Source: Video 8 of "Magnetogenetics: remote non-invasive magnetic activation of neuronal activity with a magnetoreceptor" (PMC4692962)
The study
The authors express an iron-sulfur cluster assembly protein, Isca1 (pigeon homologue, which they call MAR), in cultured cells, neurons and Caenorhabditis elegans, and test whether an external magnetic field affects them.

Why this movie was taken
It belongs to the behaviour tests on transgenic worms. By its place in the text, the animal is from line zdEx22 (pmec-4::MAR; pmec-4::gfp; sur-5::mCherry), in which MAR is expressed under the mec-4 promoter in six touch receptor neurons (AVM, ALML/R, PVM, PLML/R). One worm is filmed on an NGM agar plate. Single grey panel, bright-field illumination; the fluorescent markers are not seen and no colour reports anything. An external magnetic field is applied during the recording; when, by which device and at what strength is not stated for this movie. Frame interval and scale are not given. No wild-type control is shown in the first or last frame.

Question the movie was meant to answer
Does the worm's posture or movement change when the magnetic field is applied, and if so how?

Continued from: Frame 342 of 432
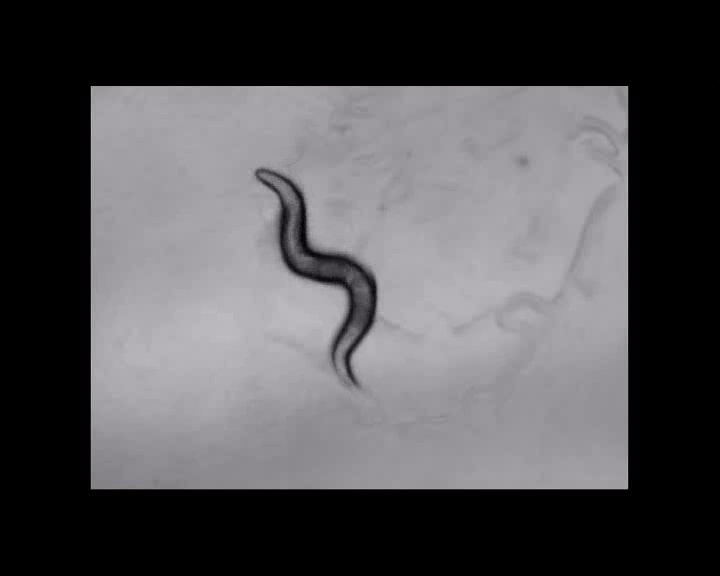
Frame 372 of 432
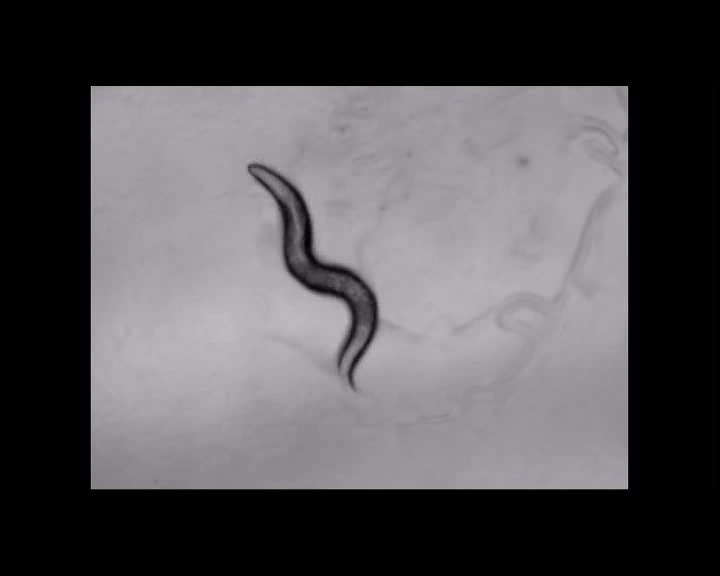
The worm's forward wave loses strength and the body settles again almost to a hold. Early in the interval the front, mid-body and last bends all shift slightly tailward, and a pale mark in the granular mid-body slides a little headward. After that the body bends hardly change. The head makes only shallow side-to-side corrections and reaches slightly forward, and the neck bend broadens instead of deepening. The tail tip gains little ground, so the modest thrust seen before is not sustained.

AVB and B-type motor neuron drive has probably fallen without AVA taking over, while RMD and SMD keep the head swinging weakly.

No reversal has appeared since "Field ON" vanished, and this reversal-free stretch now seems longer than the forward phases seen while the label was on. It resembles the nearly paused baseline. That on-off pattern fits touch neuron excitation having ended, slightly strengthening the case, but one cycle in one animal could equally be spontaneous alternation between active and quiet periods, so MAR remains unproven.

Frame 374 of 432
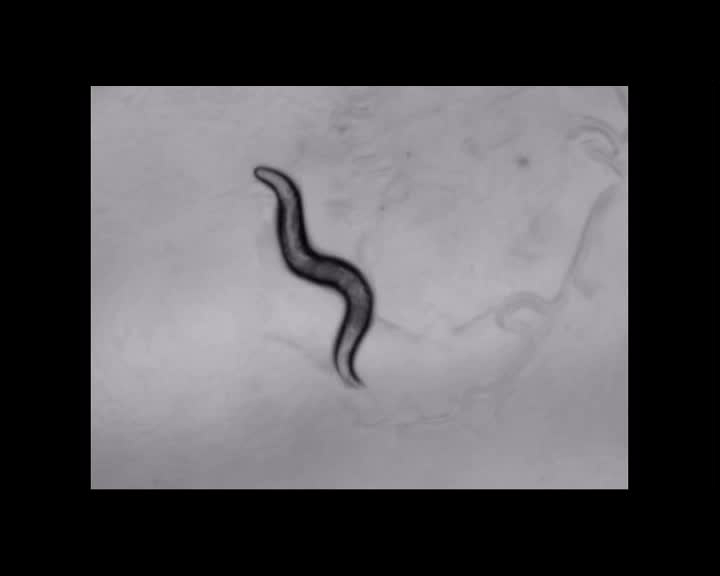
The worm breaks its near-hold with an abrupt backward shift of its body wave. Within two frame steps the neck, front, posterior and last bends all move slightly headward. The head draws back and turns more crosswise, while the tail tip swings out into a stronger hook that could feed the next backward bend. The granular mid-body mostly swings sideways, so little ground is lost. Length along the curve changes too little to show a whole-body flinch like the one before "Field ON".

Probably AVA and A-type motor neurons gain the upper hand briefly, with head muscles bending the neck further. It is too small to call a full reversal, and a skipped stretch of video could make it look faster than it was.

This is the first clear backward shift since the label vanished, so backward drive does not need "Field ON". That weakens the on-off pattern the last note counted slightly in favour of MAR. Spontaneous switching, or lingering arousal after the field, could explain it.

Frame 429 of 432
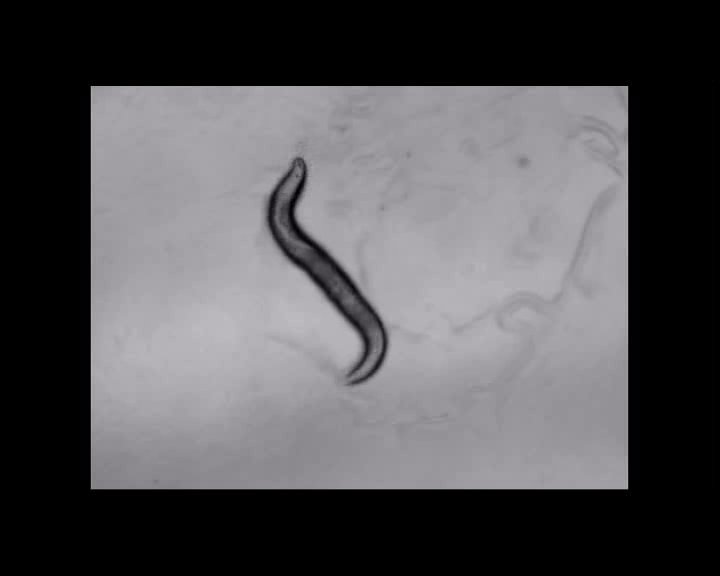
The worm's brief backward shift runs on for only another couple of frames and does not develop into a reversal; a forward wave replaces it. The head straightens, then curls crosswise to the opposite side, leaving a new neck bend. That bend moves into the front body while the older mid-body bend flattens and the posterior bend runs toward the tail, leaving the granular mid-body nearly straight. At the end the direction flips again: the neck bend slides back toward the head, the head draws back, the tail hook lengthens and the body tissue slips back by about a twentieth of body length. The tail gains almost no ground overall.

RMD and SMD neurons probably start the head bend, and AVB with B-type motor neurons pass it back. AVA probably regains influence briefly at the end.

With the label still absent, forward waves and small backward shifts continue, so neither depends on it. The fuller backward waves were seen only while it was on, which remains suggestive. One field cycle, one worm and no control cannot separate MAR-driven touch neuron excitation from spontaneous switching.

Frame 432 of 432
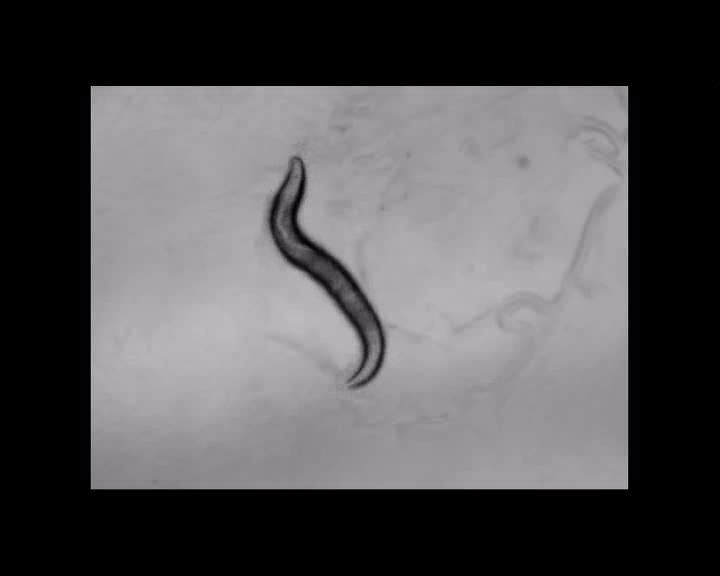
The worm ends the movie in a small forward wave. The neck bend and posterior bend both shift slightly tailward, the almost straight mid-body takes on a gentle curve, and a pale mark in its granular tissue slides about 1% of body length headward. The head eases forward as its side bend relaxes. The tail hook opens, then partly returns as the posterior bend runs into it, and the tip gains no clear ground, so the wave still slips.

B-type motor neurons under AVB have probably taken over again from the brief backward drive that ended the last interval.

Overall, this worm was mostly paused before "Field ON". Within a few frames of the label it began a backward wave that grew far beyond any other here, then switched direction repeatedly, and afterwards it made mainly forward waves between quiet spells. That order is compatible with MAR-driven touch neuron excitation. The start was close to the label, but small backward shifts also came without it, and the head kept swinging instead of being held still as in a touch escape. Repeated field cycles and MAR-free controls would be needed to exclude spontaneous switching.

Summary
*C. elegans* crawls by passing dorsal-ventral bends along its body-wall muscle. From other work, AVB and B-type motor neurons drive forward waves, AVA and A-type motor neurons drive backward ones, and touch neurons bias the choice. None of these cells is visible here, and the frame interval is unknown, so frame numbers stand for time.

The worm was nearly paused through frames 1–113, apart from small backward slips of a few percent of body length, a quick flinch (52–54), head swings and one short forward shift. "Field ON" stood from 114 to 289. The head flicked at 117, and from 119–122 the bends began to move headward. This backward wave ran about 60% of a body length, slightly over one full wave, and ended by about 190, while the tissue slid back only about 15%. The worm then switched between forward and backward waves until the label left. Afterwards forward waves alternated with quiet spells (321–372), small backward shifts came at 370–376 and 419–427, and a small forward wave ended the movie. Bends slid over the agar throughout, so net travel was small.

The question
Partly. The worm's behaviour differs with the label on: a backward wave starts five to eight frames after it and becomes much the largest of the movie, and two further backward phases of 15–25% of body length follow (224–241, 264–274). Without the label, backward shifts stayed below about 9%. The bending pattern moved about three and a half times as fast during the label as before it, and stayed twice as fast afterwards.

Whether the field or MAR caused this is not answered. The short delay and the reversal fit touch neuron excitation, since joint stimulation of head and tail touch neurons mainly raises reversals [PMC8827482]. But small backward shifts and similar head swings occurred without the label, so one could have coincided with it and grown spontaneously, and the continuing head swings do not look like a touch escape. There is one field cycle, one worm and no MAR-free control here. In cultured cells, another group found no calcium response to magnetic fields with this protein alone [PMC5352684]; worms were a separate test.

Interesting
First, the body wave repeatedly slips: bends shift along the body and over the agar while mid-body tissue gains about a quarter to a half of that distance (146–161, 196–251). Poor grip on the surface or weak bending could explain this. I am fairly sure of the slip, not its cause. Wild-type worms tracked on the same plate, then on drier agar, would separate these.

Second, the head swings while the body nearly holds still or carries a backward wave (109, 161, 194). Head motor circuits may run independently, with incomplete suppression during reversal; in other work, tyramine from RIM acts through LGC-55 on neck muscle, RMD, SMD and AVB to suppress such swings [PMC4562599]. I am moderately confident. Calcium imaging of RIM, RMD and SMD, with tyramine mutants, would test it.

Third, both ends drew inward at 52–54, before the label, as the body shortened by about 3% and the bends began a small backward shift. This could be co-contraction, a defecation step, or skipped video; confidence is low. Continuous high-speed recording over several defecation cycles, with intestinal calcium imaging, would distinguish them.

